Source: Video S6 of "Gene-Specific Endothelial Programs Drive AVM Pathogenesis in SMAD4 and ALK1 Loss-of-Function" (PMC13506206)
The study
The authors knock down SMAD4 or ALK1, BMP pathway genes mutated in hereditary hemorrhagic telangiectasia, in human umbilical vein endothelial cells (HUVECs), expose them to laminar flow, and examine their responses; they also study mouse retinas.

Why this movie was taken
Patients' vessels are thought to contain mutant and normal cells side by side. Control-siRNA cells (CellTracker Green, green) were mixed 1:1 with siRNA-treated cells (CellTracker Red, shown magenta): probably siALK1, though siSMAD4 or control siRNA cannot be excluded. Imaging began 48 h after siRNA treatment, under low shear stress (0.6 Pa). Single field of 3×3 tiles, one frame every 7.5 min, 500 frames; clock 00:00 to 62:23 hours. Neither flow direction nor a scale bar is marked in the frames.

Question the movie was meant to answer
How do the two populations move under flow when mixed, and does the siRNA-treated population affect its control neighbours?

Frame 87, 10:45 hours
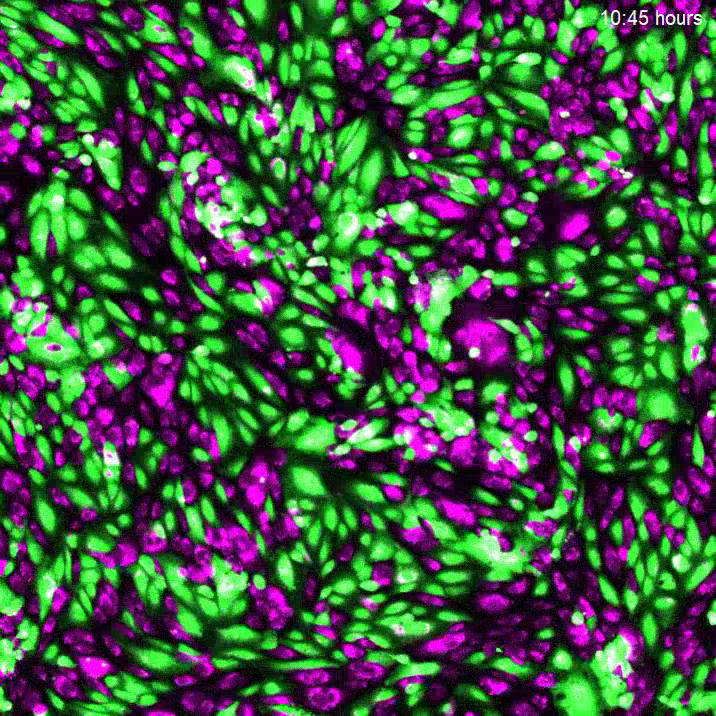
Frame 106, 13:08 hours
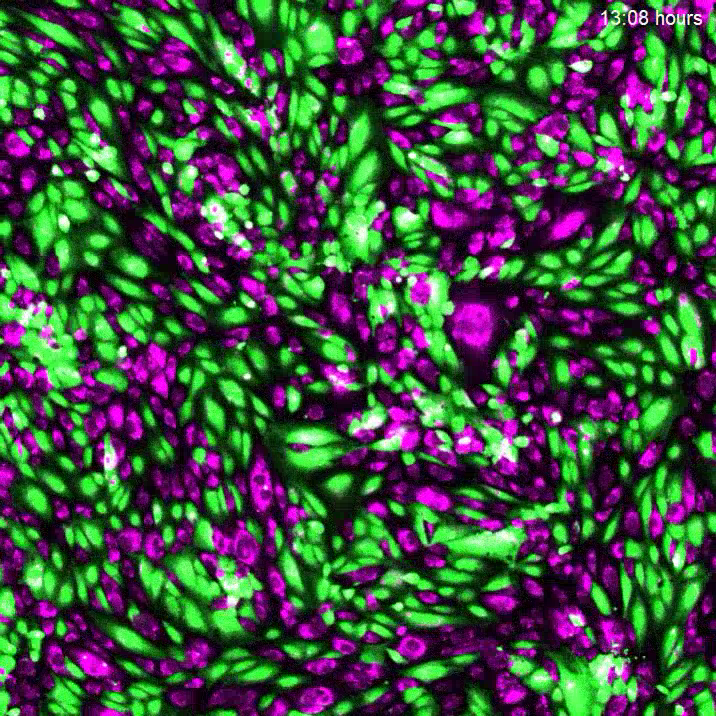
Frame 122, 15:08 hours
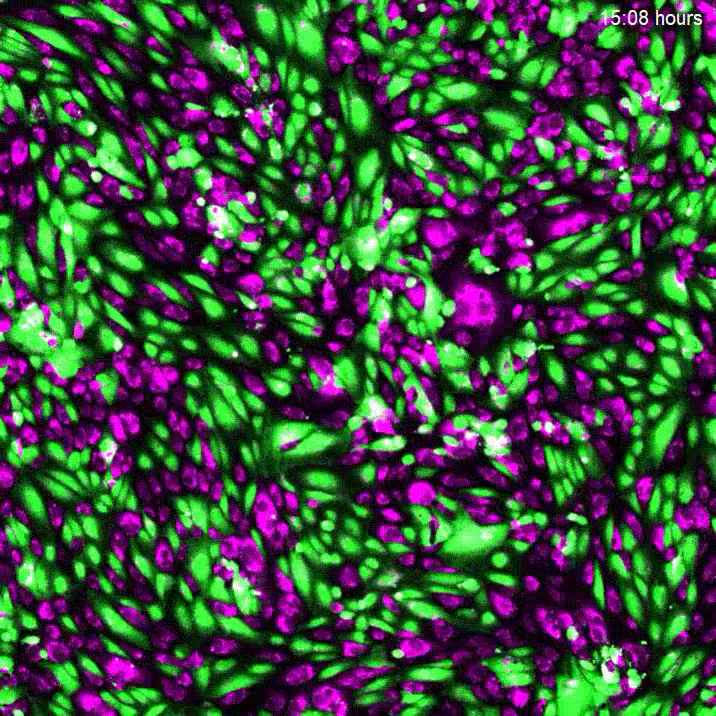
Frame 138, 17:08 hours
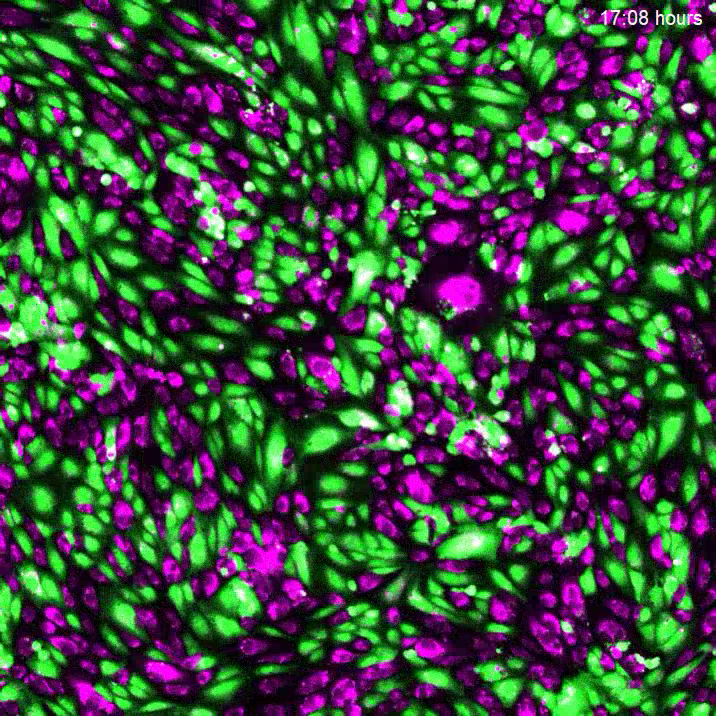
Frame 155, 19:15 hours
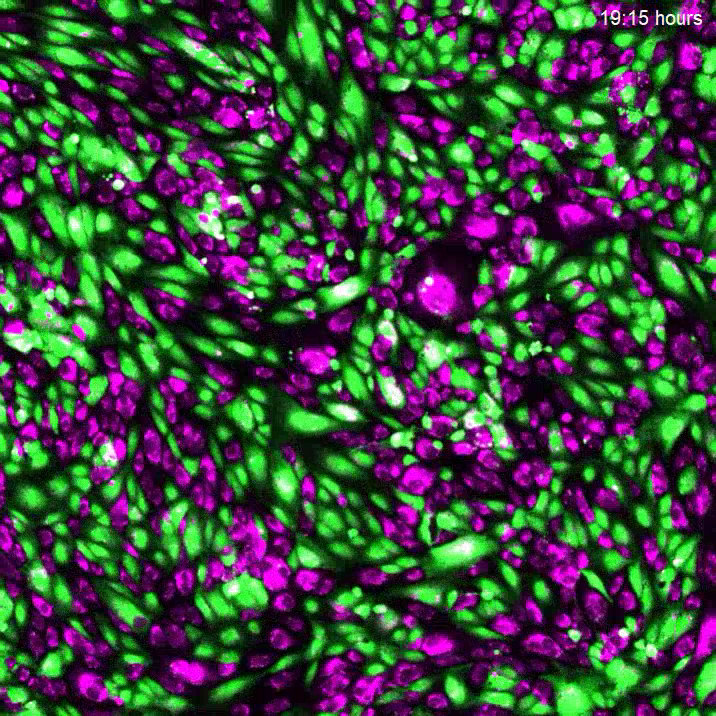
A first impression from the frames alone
The sheet adopts an axis about a day before it adopts a direction along it. Seen and measured in the notes: long axes share an oblique lean by about 13:08, yet cells still move almost equally in all directions, and at 24:23 neighbours slide in opposite directions along the same stream. A shared heading is regional at 37:45, and about 90% of both populations follow it by 52-56 h. Inference: elongation axis (actin, adhesion and junction order, possibly local contact guidance) and front-rear polarity (Golgi, Rac, flow sensing) may be set by separate steps, with a nematic sheet becoming polar late. Round cells that travel far, and a spindle that barely travels, also separate shape from heading. Alternative: flow magnitude or another condition changed late.

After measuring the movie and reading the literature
Lean and travel direction settle in varying order
In one sheet of vessel-lining cells under gentle flow, part of the sheet leaned along the later travel line before the cells shared a direction, but in two other cell mixtures the shared direction came first and the lean followed, so the two are separable and have no fixed order.

Endothelial cells under flow settle two things: which way to lie and which way to travel. The first reader saw the first settled about a day before the second.

What could not be tested comes first. There is one movie per condition, no pump log, no marked flow direction and no Golgi stain, so cause and mechanism stay open.

In this movie the reader is partly right. Tracking both colours separately, I find weak shared lean by 12-16 h (|S| about 0.3 green), while global heading is absent until about 37 h and then climbs to 0.73; 85-88% go forward at 52-56 h. Locally, 2-7 of 36 tiles show lean along the final line without heading at 8-44 h, and 0 of 36 the reverse. Cells lying across the line do not advance at 38-44 h (66 of 140), while those along it do (P 0.39).

But that is a minority of the field. The early global lean points at 48 degrees, the final one at 21, and about half the final order arrives with the heading. The lead is about a day at quarter-rise but 3-9 h at half-rise, not significant in green. Neighbours mostly move together.

It is not a rule. In s014 heading is present from the first hours with almost no global lean: heading-only tiles reach 17 of 36, axis-only 0, and 113 of 145 cells lying across the line advance. In s015 the sheet first orders near-perpendicular to its later course, then gains heading: up to 25 of 36 heading-only tiles, axis-only 0, and 136 of 162 off-line cells advance. Alignment follows by 13-18 h at half-rise.

Against full independence, cells already on the line always show the stronger heading, and tile lean and heading correlate. Lying on the line helps but is not required.

The paper's text reports onsets of about 30 h for control mosaics and about 20 h with siALK1, with strong upstream travel beside siSMAD4. By that match the main movie is probably control plus control (Video S4), not siALK1. Drift is unlikely to 52 h and unresolved later. Figures could not be opened.

Late heading is therefore already reported, and separability is known (PMC7960671; PMC9165505). What I did not find in print is the time order of the two in mosaics. The next test is the same two curves on all four replicates per condition.

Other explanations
1. Reader's ordered sequence, axis first then direction along it. As a description of the main movie, about 55%: for it, 0 of 36 heading-only tiles through 44 h, the quarter-rise lead, and no forward motion in off-line cells (66 of 140). Against it: early axis 48 deg not 21 deg, half the order gained with the heading, early weak bias in along-line cells. As a rule for these sheets, under 5%: 0 axis-only tiles in s014 and s015.
2. Flow changed late (pump step): about 7%. No pump log. Against: onset differs in the three movies (from the start, about 20-25 h, about 37 h), the rise takes about 20 h, frame differences show no late jump, and the text reports late onset as averages of n=4. A separate pump problem per slide is not excluded.
3. Stage drift or tracking artefact: about 5%. Injected drift recovered; both colours tracked separately agree; spots static at zero motion to about 52 h, weak contrast in main and unresolved after 47 h.
4. Early axis reflects a few pre-existing domains rather than a response to flow: about 55%, compatible with the best explanation. For: the early axis differs by slide (48 deg; weak about 84 deg; 85 deg). Against: narrow tile-bootstrap CIs in main and s015, but 36 neighbouring tiles are not independent. Perpendicular low-shear alignment with VEGF in the medium is a possible cause, untested.

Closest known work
Nearest: PMC7960671 (Vion 2021, same senior author; opened, passages). Flow and VEGF control polarity and alignment by different mechanisms; at low shear with low VEGF cells align perpendicular; 'polarity and alignment can occur independently'. Same: separability, perpendicular low-shear sheets. Differs: endpoint Golgi staining, no time order, no mosaics. Left as new: the time order of travel direction and axis, differing among three mosaic movies.
PMC13506206 (source; opened, passages): same heading onsets; no axis over time in mosaics in the text.
PMC11741317 (preprint; opened, passages): same mosaics, delayed migration beside siALK1; no axis timing seen.
PMC9165505 (Stefopoulos 2022; opened, passages): alignment along or across flow depending on shear, identical upstream polarity. Differs: set by shear level, within about 8 h.
PMC12518141 (Nat Phys 2025; opened, passages): time-resolved nematic ordering under flow, with cells migrating with and against flow. Closest to the reader's nematic-without-polar state; no later switch to one heading in the passages read.
PMC13731646, PMC4798962: search abstracts only, not opened; upstream migration in shear gradients; Wnt5a/Wnt11 loss and lower shear threshold.

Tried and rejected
- My first reading, that in all three movies the axis turns with or after the heading, was too wide: the tile and strict off-axis tests put the main movie closer to axis-first, and I narrowed it.
- Global |S| for axis onset counts off-line order (half-rise CI 11-45 h in main green), so S was projected on the travel line. The choice matters: by |S| alone, some global axis precedes heading in 2 of 3 movies (main, s015).
- Tile prediction test: shift p cannot go below 0.03 (36 shifts); earlier S predicts later P in main and s015 but not s014 (rho -0.10 and 0.04). No causal order follows.
- Static-spot drift check in main failed; replaced by shift-and-stack, which has low contrast in main and does not resolve 47-62 h because moving cells dominate.
- Thresholds for axis-only and heading-only tiles were chosen once and not varied; tiles hold few cells.
- Monocultures: nuclei near-perpendicular in s010 (|S| 0.31-0.36, 18-36 h), along the line in s011 from 24 h; P changes sign in s010. Drift was not checked, and nuclear shape is not body axis.
- First hours (frames 1-9): display/focus jump at frame 8; not interpreted.

